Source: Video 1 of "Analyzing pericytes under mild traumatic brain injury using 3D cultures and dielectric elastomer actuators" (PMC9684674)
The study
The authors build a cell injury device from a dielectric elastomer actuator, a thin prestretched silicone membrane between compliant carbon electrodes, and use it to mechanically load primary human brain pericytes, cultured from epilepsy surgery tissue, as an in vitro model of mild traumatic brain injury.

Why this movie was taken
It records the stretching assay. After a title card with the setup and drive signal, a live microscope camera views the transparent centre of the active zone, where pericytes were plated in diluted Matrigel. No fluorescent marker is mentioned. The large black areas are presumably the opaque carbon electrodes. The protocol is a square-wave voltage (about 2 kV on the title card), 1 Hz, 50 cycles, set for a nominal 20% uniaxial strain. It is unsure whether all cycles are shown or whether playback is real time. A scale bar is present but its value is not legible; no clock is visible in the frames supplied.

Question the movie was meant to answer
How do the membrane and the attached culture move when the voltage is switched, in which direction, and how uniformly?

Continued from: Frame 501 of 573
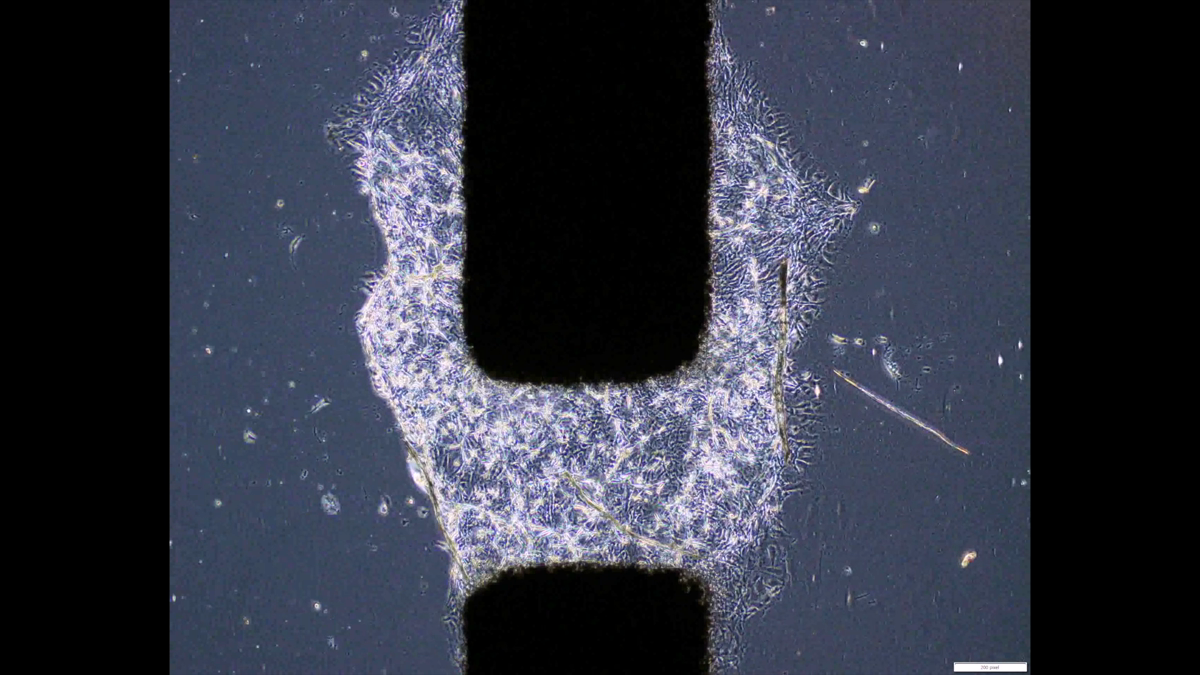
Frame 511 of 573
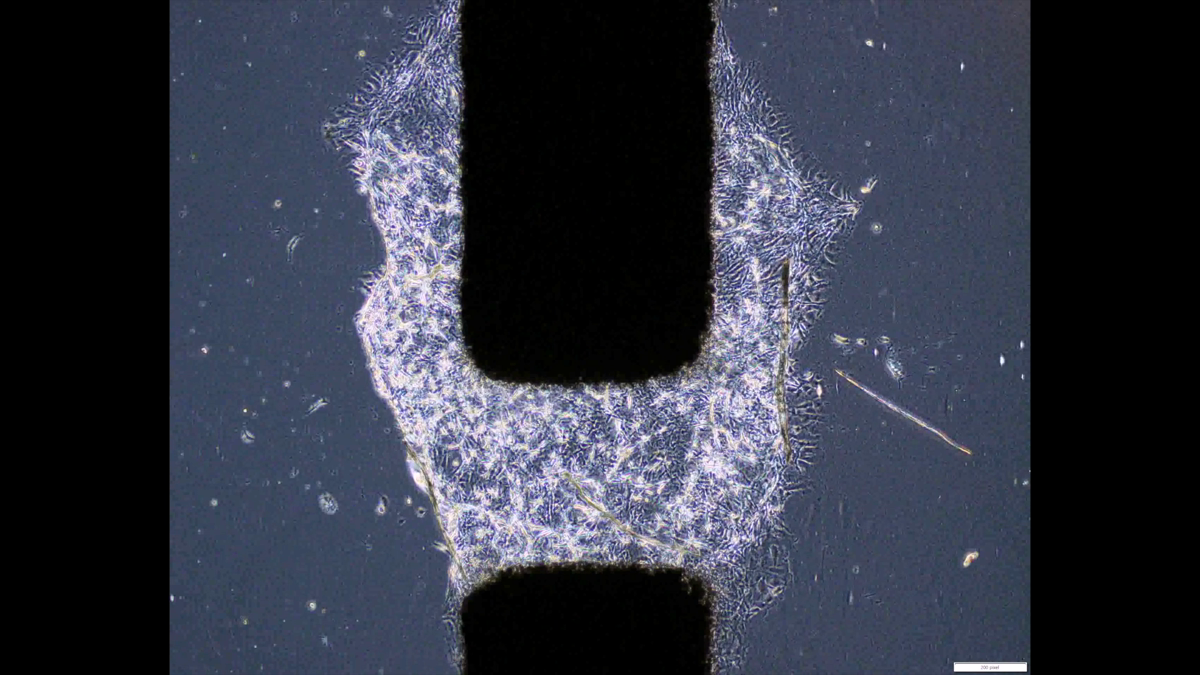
The gap pericytes take a fifteenth stretch and are released. They are pulled outward by 503 and change little through 509, with the electrodes about 21% wider, then recoil by 511. There, electrodes and bare-membrane fibre lie slightly outside their 501 positions, matching the brief viscoelastic tail seen before.

The two halves of the gap now receive very different doses. On the side of the loose bare-membrane fibre, cells are still stretched by about 18–19% and return in step with the silicone. In the opposite half strain is only about 10%, and cells near the margin travel about 60% as far as their mirror-image neighbours. Less strain on the cells is not necessarily protection: loads pass through fewer or weaker attachments, and cells that lose anchorage may be harmed in another way.

Each jump also drags the culture through the medium, adding a short pulse of fluid shear, probably cushioned where Matrigel covers it. Flow could help lift an edge that is already loose. No clumps are visibly swept away, but staying in place says nothing about viability: pericytes could remain anchored while leaking ions or releasing ATP, as stretched cells of other types do, and this contrast would miss both.

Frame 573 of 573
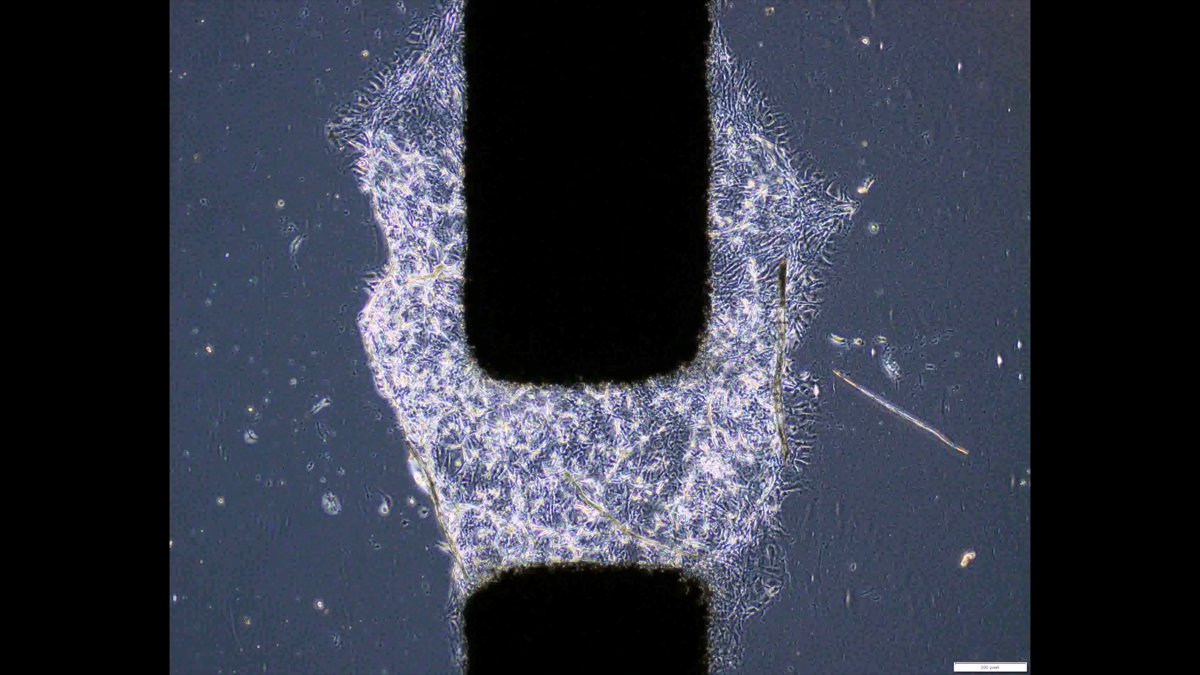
The gap pericytes stay relaxed to the end: no further stretch follows the release at 511. The rest lasts about 62 frames, roughly three cycle lengths, so the drive has stopped or at least paused after 15 visible stretches, short of 50. By 573 the electrodes have narrowed by about 2–3%, most of it within a few frames. The slower remainder returns bare-silicone landmarks to their pre-stretch places, so the membrane's small accumulated creep is largely recoverable.

The culture does not recover equally. On the side of the loose bare-membrane fibre, spindles and clumps are back where they began. The opposite margin stays about a third of a stroke inward of its original place, smoother and with many outward spindles folded in or lost, and hardly moves relative to the silicone once loading ends. Lasting slip or peeling of gel and cells fits this better than contraction, although tension stored in the pericytes or gel may have drawn the freed edge inward.

Both sides of the silicone kept a nearly constant stroke throughout, so attachment, not the drive, changed the dose: gap strain ended near 18–19% on one side and 10% on the other. Membrane leak, actin damage and inflammatory signalling need later assays.

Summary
Voltage squeezes the prestretched silicone thinner, so it widens and loads the attached pericytes. After the title material the cells appear as a dense spindle network. The first stretch comes between frames 220 and 221, and exactly fifteen are shown, about 20 frames apart (about 1 s if playback is real time). Each pulls gap cells outward within about two frames, creeps briefly and recoils. After the release at 511 no load follows through 573, so 50 cycles are not shown. The silicone's small tails and slow creep, under 1% of electrode width, recover by the end.

The culture does not stay coupled equally. On the side of the loose bare-membrane fibre it keeps step with the silicone. On the opposite side it lags slightly from the first stretch and then slips progressively, clearly from about frame 340. By 573 that margin rests about a third of a stroke inward, smoother and with many outward-pointing spindles folded in or lost. Leak, cytoskeletal damage and inflammation cannot be seen.

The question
The movie answers direction and membrane repeatability clearly. Motion is across the line joining the electrodes: they widen by 21–22% while the gap shortens by about 2–3%, and bare silicone on both sides keeps a nearly constant stroke. Uniformity in the culture is poor and worsens. Frames 219 against 231 and 501 against 510 show gap strain staying near 18–19% on the fibre side but falling from about 14–15% to 10% on the other. Flank cells mostly translate, with roughly 1–2% squeeze. Frames 220–221, 361 and 479–491 show the abrupt switching. Strain in individual cells, out-of-plane motion, cells over the carbon, true switching speed and the remaining cycles stay unresolved.

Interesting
1. One side of the culture partly decouples from the membrane (rest frames 219, 360, 441, 573). I am confident of the slip, less sure of its mechanism: failing cell adhesions, gel peeling from silicone, or shear within a thick layer. It builds up over load cycles and the margin does not creep independently at rest, which argues against steady active contraction, though cell tension may draw a freed edge inward. Image actin and membrane at higher magnification with beads in both silicone and gel, and compare blebbistatin-treated and unstretched controls.

2. Dose depends on place, orientation and attachment. Points along the oblique gap fibre separate by about 8% and it tilts about 5°, whereas the bare-membrane fibre only shifts. Averaging the patch would mix strongly stretched, weakly stretched and partly detached pericytes. Map bead strain, then relate calcium, dye uptake or inflammatory markers to each cell's position and angle.

3. Fast onset, brief hold and fast release repeat before slow actin recovery is likely; in bladder smooth muscle cells it takes about five minutes (PMC2917357). Damage within well-attached cells could therefore accumulate unseen. This is a guess. Vary cycle number and rest length, and measure propidium iodide entry, ATP release and live actin.

